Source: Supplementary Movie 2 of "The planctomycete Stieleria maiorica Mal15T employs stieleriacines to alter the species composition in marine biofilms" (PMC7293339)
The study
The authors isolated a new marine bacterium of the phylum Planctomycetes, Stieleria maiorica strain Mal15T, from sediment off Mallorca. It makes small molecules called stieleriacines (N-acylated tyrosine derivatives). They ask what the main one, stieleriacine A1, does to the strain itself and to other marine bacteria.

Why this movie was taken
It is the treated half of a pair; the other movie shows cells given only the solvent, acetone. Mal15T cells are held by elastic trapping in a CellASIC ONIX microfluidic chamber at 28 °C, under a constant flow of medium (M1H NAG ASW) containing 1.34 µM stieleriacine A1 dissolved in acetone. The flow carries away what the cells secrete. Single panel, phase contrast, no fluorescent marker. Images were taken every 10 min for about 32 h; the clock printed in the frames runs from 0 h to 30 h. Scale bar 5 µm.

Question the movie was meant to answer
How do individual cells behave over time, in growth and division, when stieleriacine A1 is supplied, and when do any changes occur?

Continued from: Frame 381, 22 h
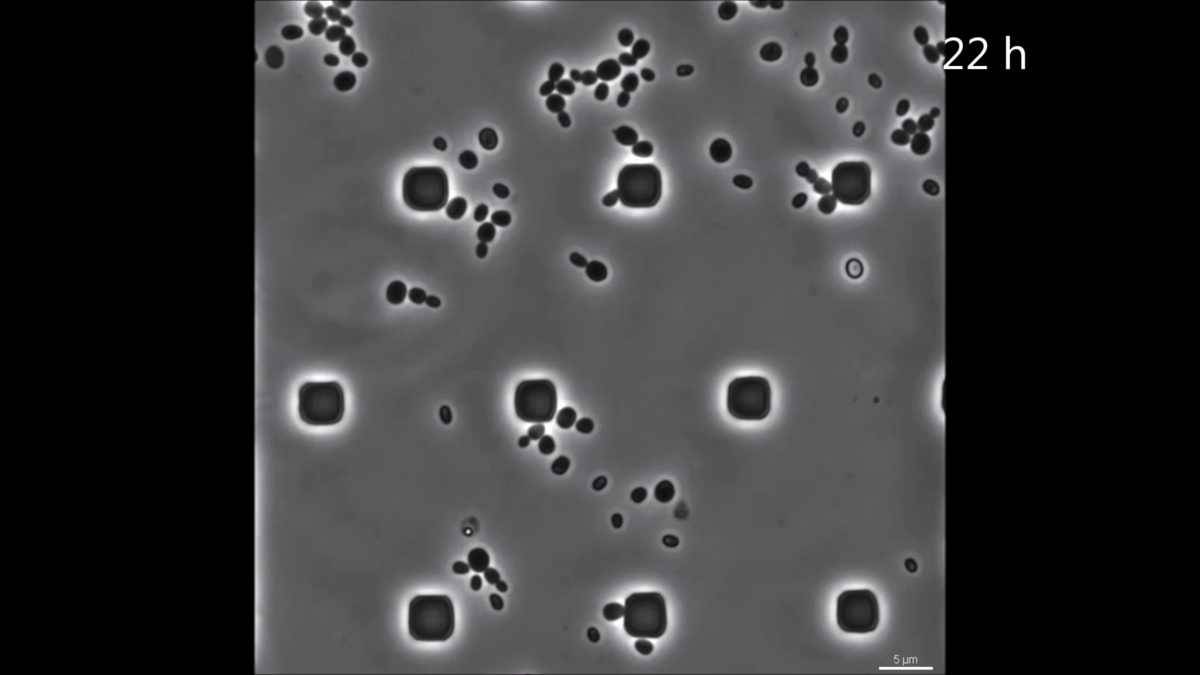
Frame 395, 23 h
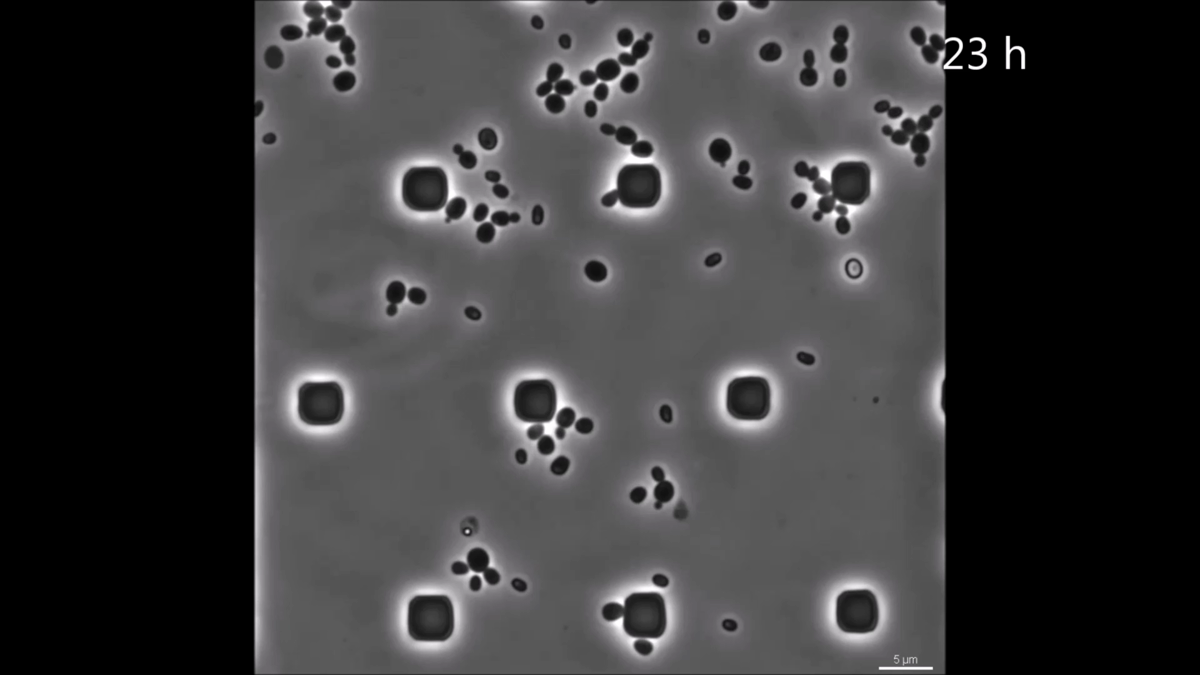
The held bud between the post rows finally separates: it leaves its solitary mother at about 22.9 h, some 50 min after it stopped lengthening. This supports the idea that a finishing step, rather than bud growth, sets release. The mother is still bare at the end of the interval. The bud below the upper-left post does much the same, staying attached and full-sized for most of the interval before going.

Settled daughters in the left-hand pair and lower-left cluster also shed offspring. The left-hand mother's own knob appears at the time point when her neighbour's bud goes, as it did near 19 h; with two cells on similar cycles this may be coincidence. New knobs appear on several bare cells around the upper-left and upper-right posts and on the large round cell above the post rows.

A small cell, if it is the same one throughout, moves around that round cell and lodges beside a settled cell, so surface contact seems to precede stable holding. Another stays beside the mother right of the central cluster. Of the two ghost-like cells only one is still bright; the other is now uniformly dark and unbudded. I see no cell burst under stieleriacine A1.

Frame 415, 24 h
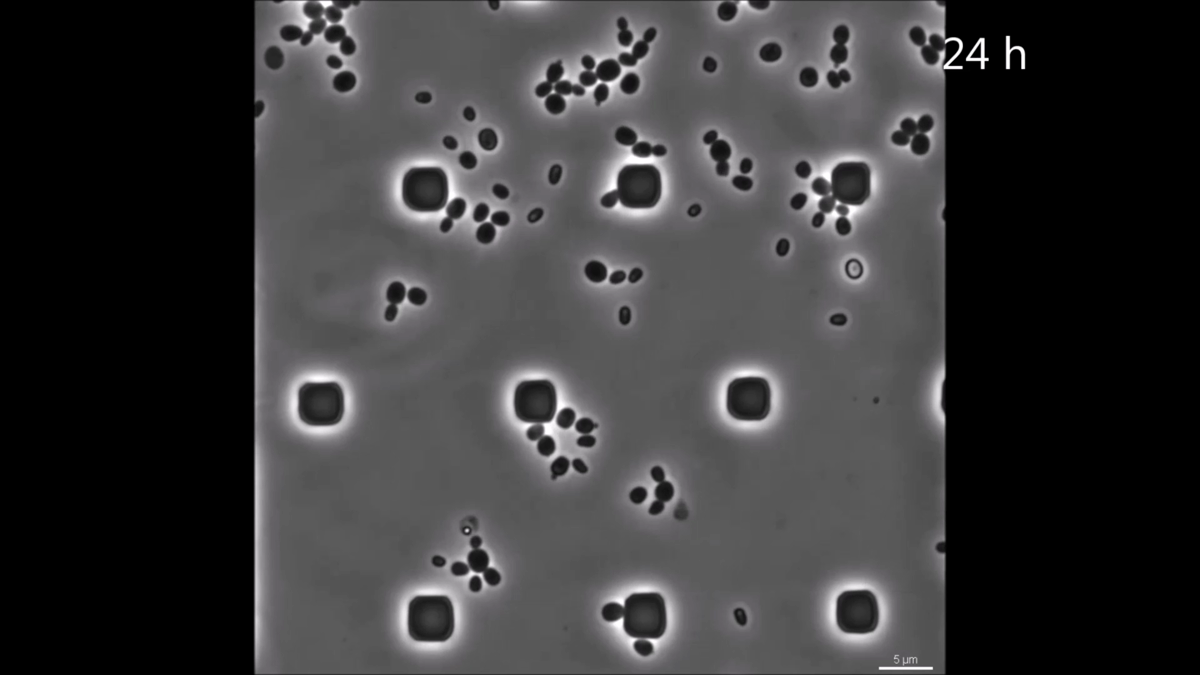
Growth and release stay unsynchronised between cells, and release turns over much of the budding population this hour. In the right-hand cluster, the several attached or lodged small cells of 23 h are gone by 24 h, leaving four bare cells. Two cells beside the upper-left post and one above the upper central post also shed well-grown buds.

Meanwhile, the large round cell above the post rows turns a pinpoint knob into a substantial, still-attached bud within the hour, while a small cell lodges near her opposite pole. The left-hand mother's bud also fills out without leaving. The large mother in the lower-left cluster starts a new knob despite three settled neighbours, so crowding at this scale does not stop her.

The solitary mother between the post rows is still bare two hours after release. Two small cells appear beside her with no preceding knob, so they are arrivals. Free cells look narrower and paler-centred than settled ones, possibly a daughter-type state, although height in the chamber could contribute. Neither arrest nor new lysis appears under stieleriacine A1.

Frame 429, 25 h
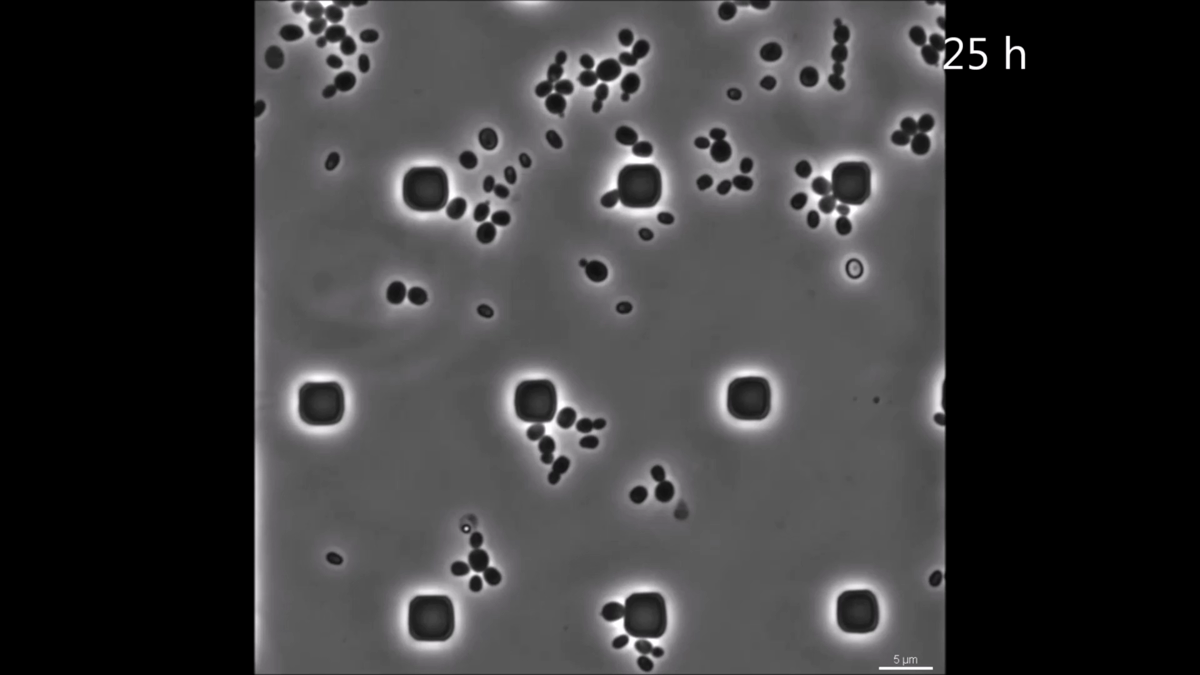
The solitary mother between the post rows restarts budding after a bare pause of about 2.2 h, back to her usual length, so her earlier long pause was not the start of an arrest. Her two visitors leave within about 10 min. A pinpoint then appears at about 25 h and is a rounded knob by 25.4 h. Another small cell briefly lodges beside her and departs, so contact neither starts nor blocks budding.

The left-hand mother sheds her filled bud within about 10 min, whereas the large round cell holds hers until about 25.2 h, when it parts and lies nearby. The bud above the upper central post is held nearly throughout, consistent with a separate finishing step.

Below the central post, two pinpoint knobs become clear buds, and new knobs appear in the upper chain. The four right-hand cells stay bare, probably between buds. Roaming small cells remain numerous, some pausing at posts. Neither a cell burst nor general arrest is visible under stieleriacine A1.

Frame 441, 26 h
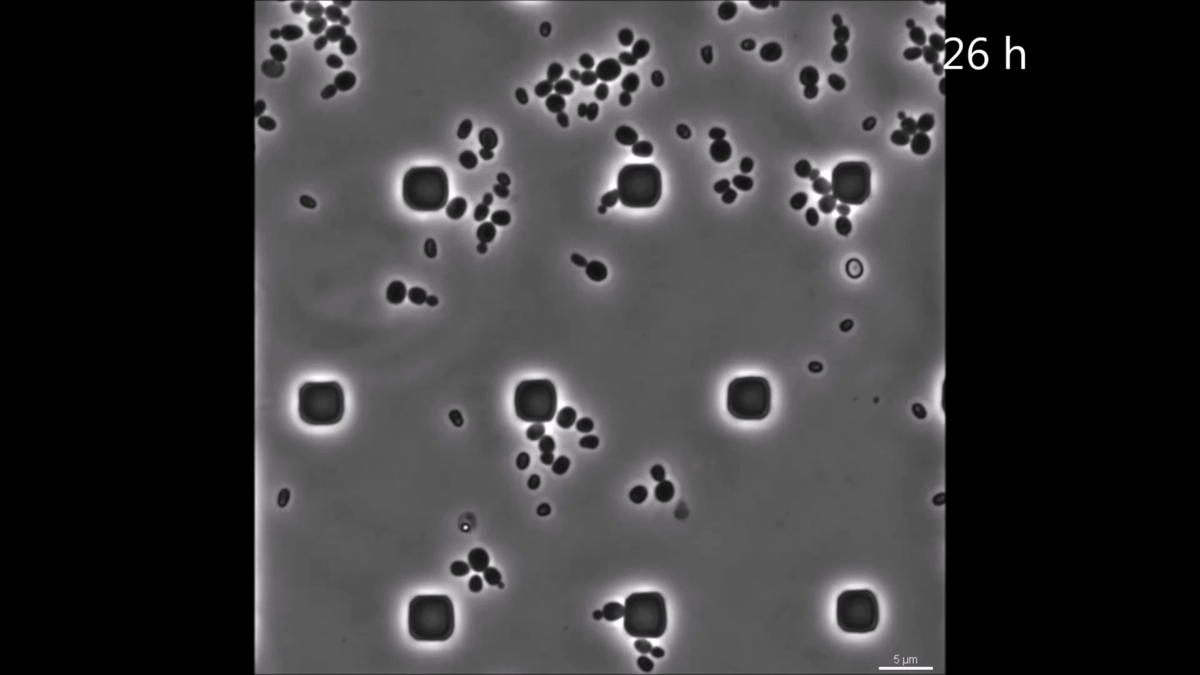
The settled daughter of the left-hand pair begins her third bud: a point appears at her free end at about 25.6 h and is a knob by 26 h. With earlier starts near 17.4 and 21.5 h, her cycle is steady at about 4.1–4.2 h, as in established mothers, so there is no sign that stieleriacine A1 is progressively slowing this lineage.

The solitary mother between the post rows extends her knob into a slender oval on a narrow neck, still attached. The right-hand cluster, bare at 25 h, has one new knob, so it was at least partly pausing between buds. Cells at the upper and lower central posts also start knobs, as does a settled cell in the lower-left cluster, whose large mother sheds the bud she began near 24 h.

Below the central post, attached buds are lost late in the interval and free cells lie nearby, probably those daughters. Small cells that gathered around the upper central post disperse again, so contact often fails to become settlement. At the left edge, the unbudded founder that has been greying for hours is touched by a neighbour and shifts from its place; its pale, uneven interior suggests a dying cell rather than a sudden burst.

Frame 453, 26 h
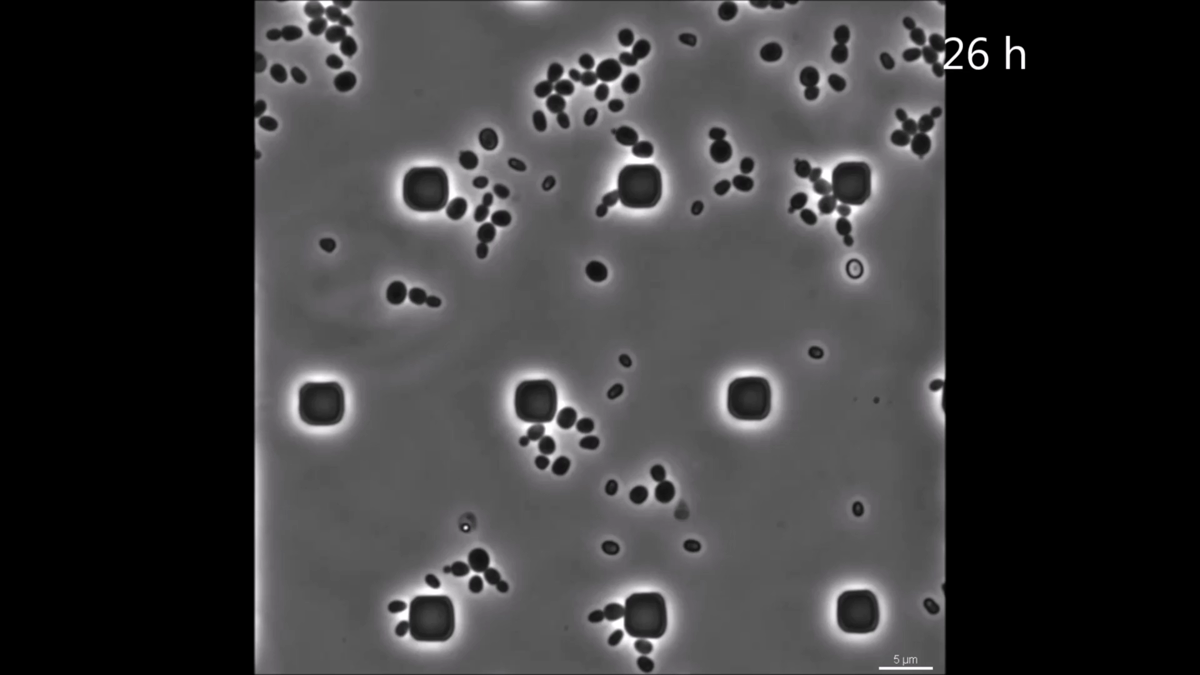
Reproduction is spreading through the right-hand cluster, whose four cells were all bare at 25 h. Its first knob enlarges, a second cell grows a distinct bud and a third shows a pinpoint. These cells were therefore mostly pausing between buds, not arrested under stieleriacine A1.

The solitary mother between the post rows keeps her slender bud for most of this interval, then loses it between successive time points, about 1.8 h after the pinpoint appeared. The earlier release came at about 22.9 h, so this cycle is about 4 h. An abrupt loss after slow filling again fits a separate finishing step, such as neck closure.

The third bud of the left-hand pair's settled daughter lengthens while her neighbour stays bare. New knobs appear on cells around both the upper-right and central posts and in the lower-left cluster. Free cells continue to shift, but one lodges beside the lower-left post and stays, and another joins it. The one ghost-like cell that is still bright is unchanged. The greyed founder at the left edge is displaced to the field border, so it no longer holds the surface as living mothers do.

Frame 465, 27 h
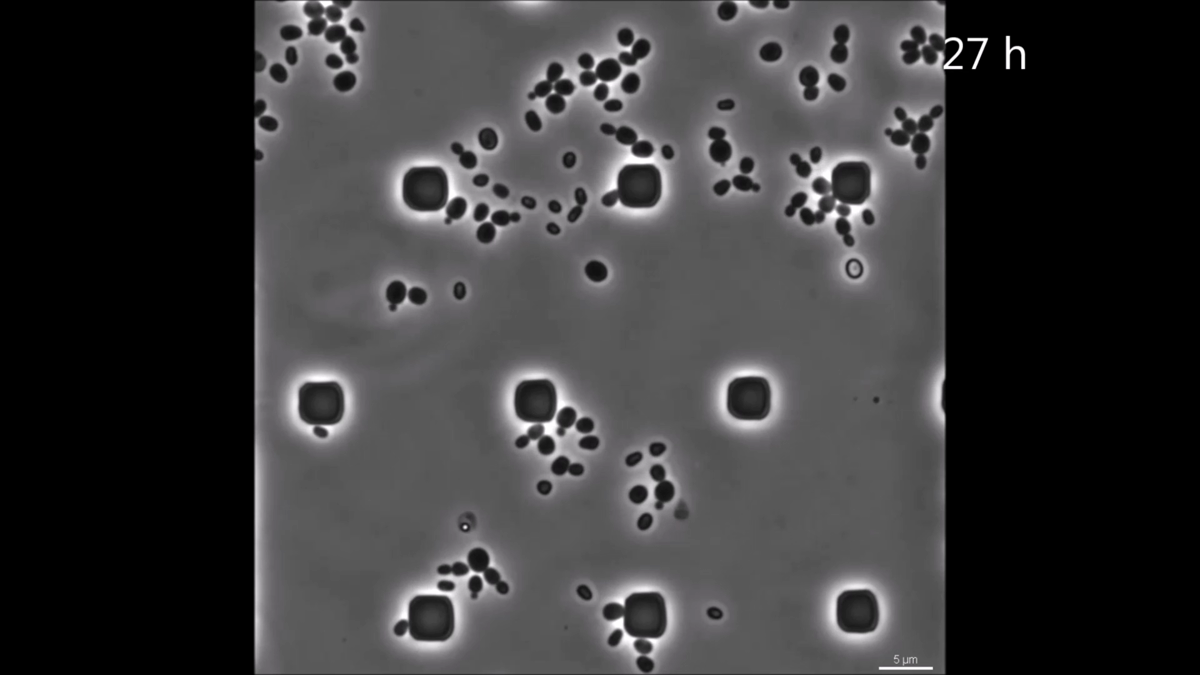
The left-hand pair completes another turn of reproduction, with no sign of slowing under stieleriacine A1. The settled daughter releases her third bud at about 27.2 h, roughly 1.6 h after its first point, and a small free cell then lies nearby, probably that offspring. Her neighbouring mother then starts a knob. That mother's starts near 18.9, 23.1 and 27.4 h give a cycle of about 4.1–4.3 h. For the third time she has begun at, or one time point after, the loss of her neighbour's bud, which could be coincidence of similar cycles rather than signalling.

All four cells of the right-hand cluster now carry buds: the third's pinpoint has filled out and the fourth has started a knob. All were therefore pausing at 25 h, not arrested.

Beside the upper central post, a settled cell sheds its bud late in the interval as small free cells gather nearby. An earlier visitor touched that bud and left. New knobs also appear around the upper-left post, while the solitary mother stays bare. I see no cell burst.

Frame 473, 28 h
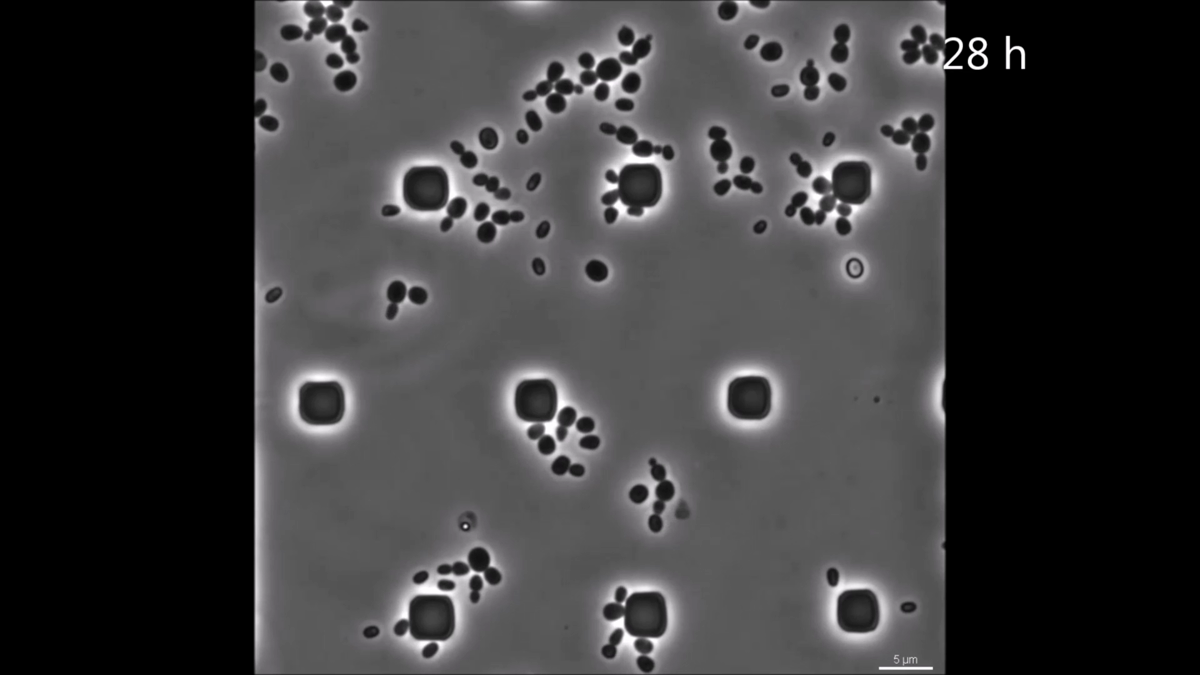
Settlement is adding cells faster around the upper central post, where several small free cells gather and some lodge against its sides. They arrive full-sized with no knob stage, so this is recruitment rather than budding; one cell on the opposite side leaves again, showing that attachment is still reversible. The cell at the end of the chain above that post grows a knob toward a small neighbour already lying there. The resulting bridge is therefore a new bud touching a visitor, not a daughter on a long stalk.

Budding stays asynchronous under stieleriacine A1. The large mother to the right of that post enlarges a faint point into a knob, opposite her settled neighbour. The left-hand mother's knob becomes a slender, attached bud. Two of the four right-hand cluster cells release buds while two keep theirs, and cells below the upper-right post and in the lower-left cluster also release.

The solitary mother remains bare, within her earlier pause. I see no new lysis.

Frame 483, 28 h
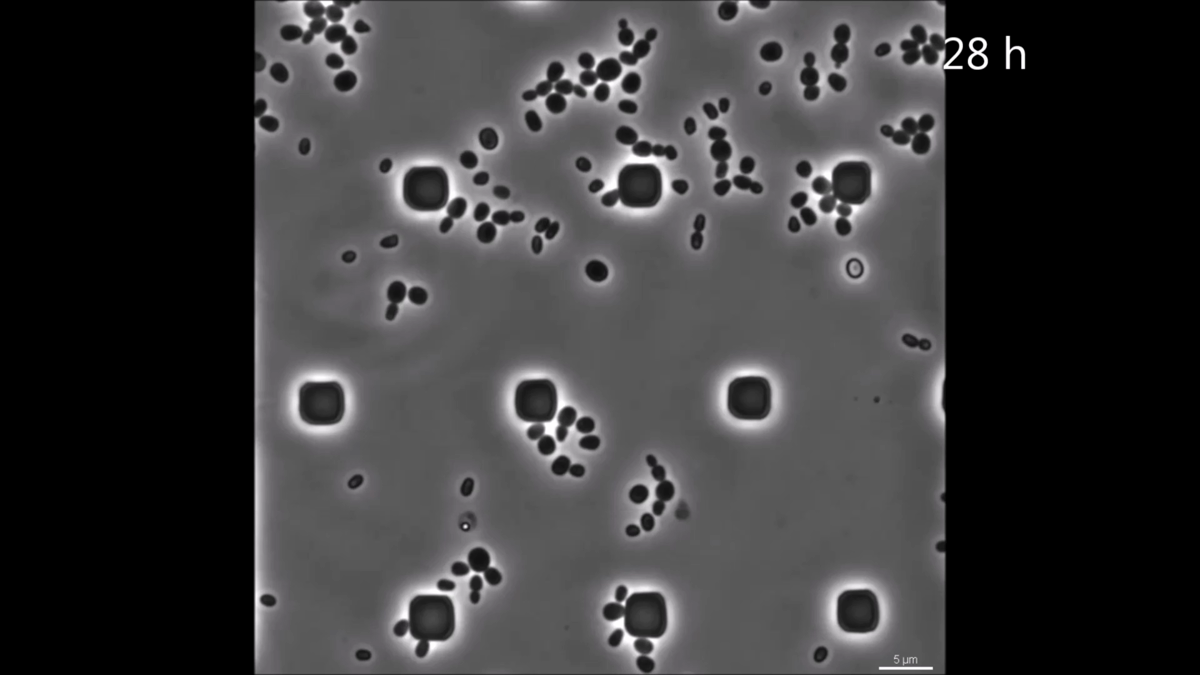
The recruitment I described around the upper central post was mostly temporary. Within one or two time points, nearly all of the gathered small cells leave its sides and only one holds the same spot, while others shift nearby. Both visitors at the lower-right post also go. This species is reported to have sessile mothers and motile daughters, with matrix or fimbriae but no stalk or holdfast (PMC7717043), so these cells have probably not yet made a firm fimbrial or matrix bond. Free cells meet end-to-end or side by side, with no preceding knob, so these are encounters rather than divisions.

Firmly held mothers keep budding under stieleriacine A1. The mother right of that post extends her knob into a slender bud, and the central-cluster cell below does the same. A fresh knob appears at the top of the upper chain. Meanwhile, several filled buds leave, including ones around the upper-left and upper-right posts and in the right-hand cluster, feeding the roaming pool. The left-hand mother still holds hers, and the solitary mother remains bare. I see no cell burst.

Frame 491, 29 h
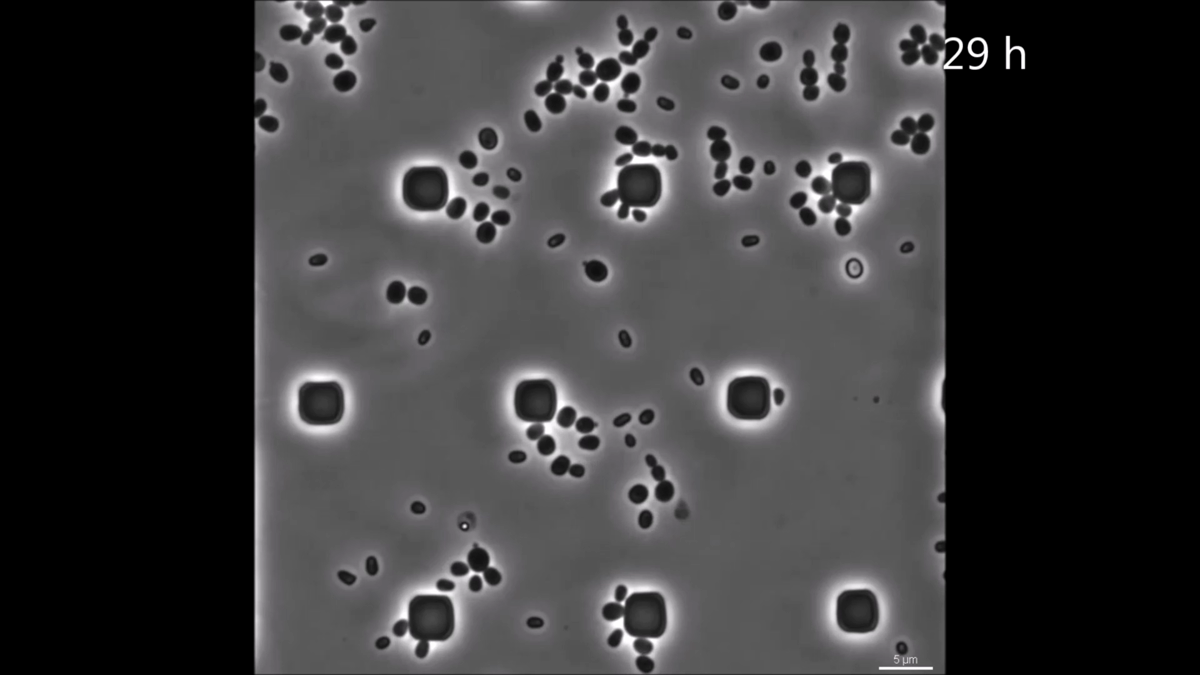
Release dominates this interval, while the next round starts in mothers that have already paused. The solitary mother between the post rows grows a pinpoint knob, some 2–2.5 h after her last release. Her bare pause is therefore much as before, with no sign of progressive slowing under stieleriacine A1. The left-hand mother sheds her slender bud, leaving both members of that pair bare. Buds also leave cells below the upper-left post, in the central and lower-central clusters, and in the right-hand cluster, whose four cells are bare again.

New pinpoints appear on the large lower-left mother and on a cell in the central cluster. Bud initiation and release thus continue side by side, cell by cell.

Free, narrow, pale-centred cells change position between time points. One lodges under the upper central post and stays for the rest of the interval, later joined by another, and one reaches the previously empty right-hand post of the middle row. These are probably settlement attempts, and many may fail. I see no new lysis.

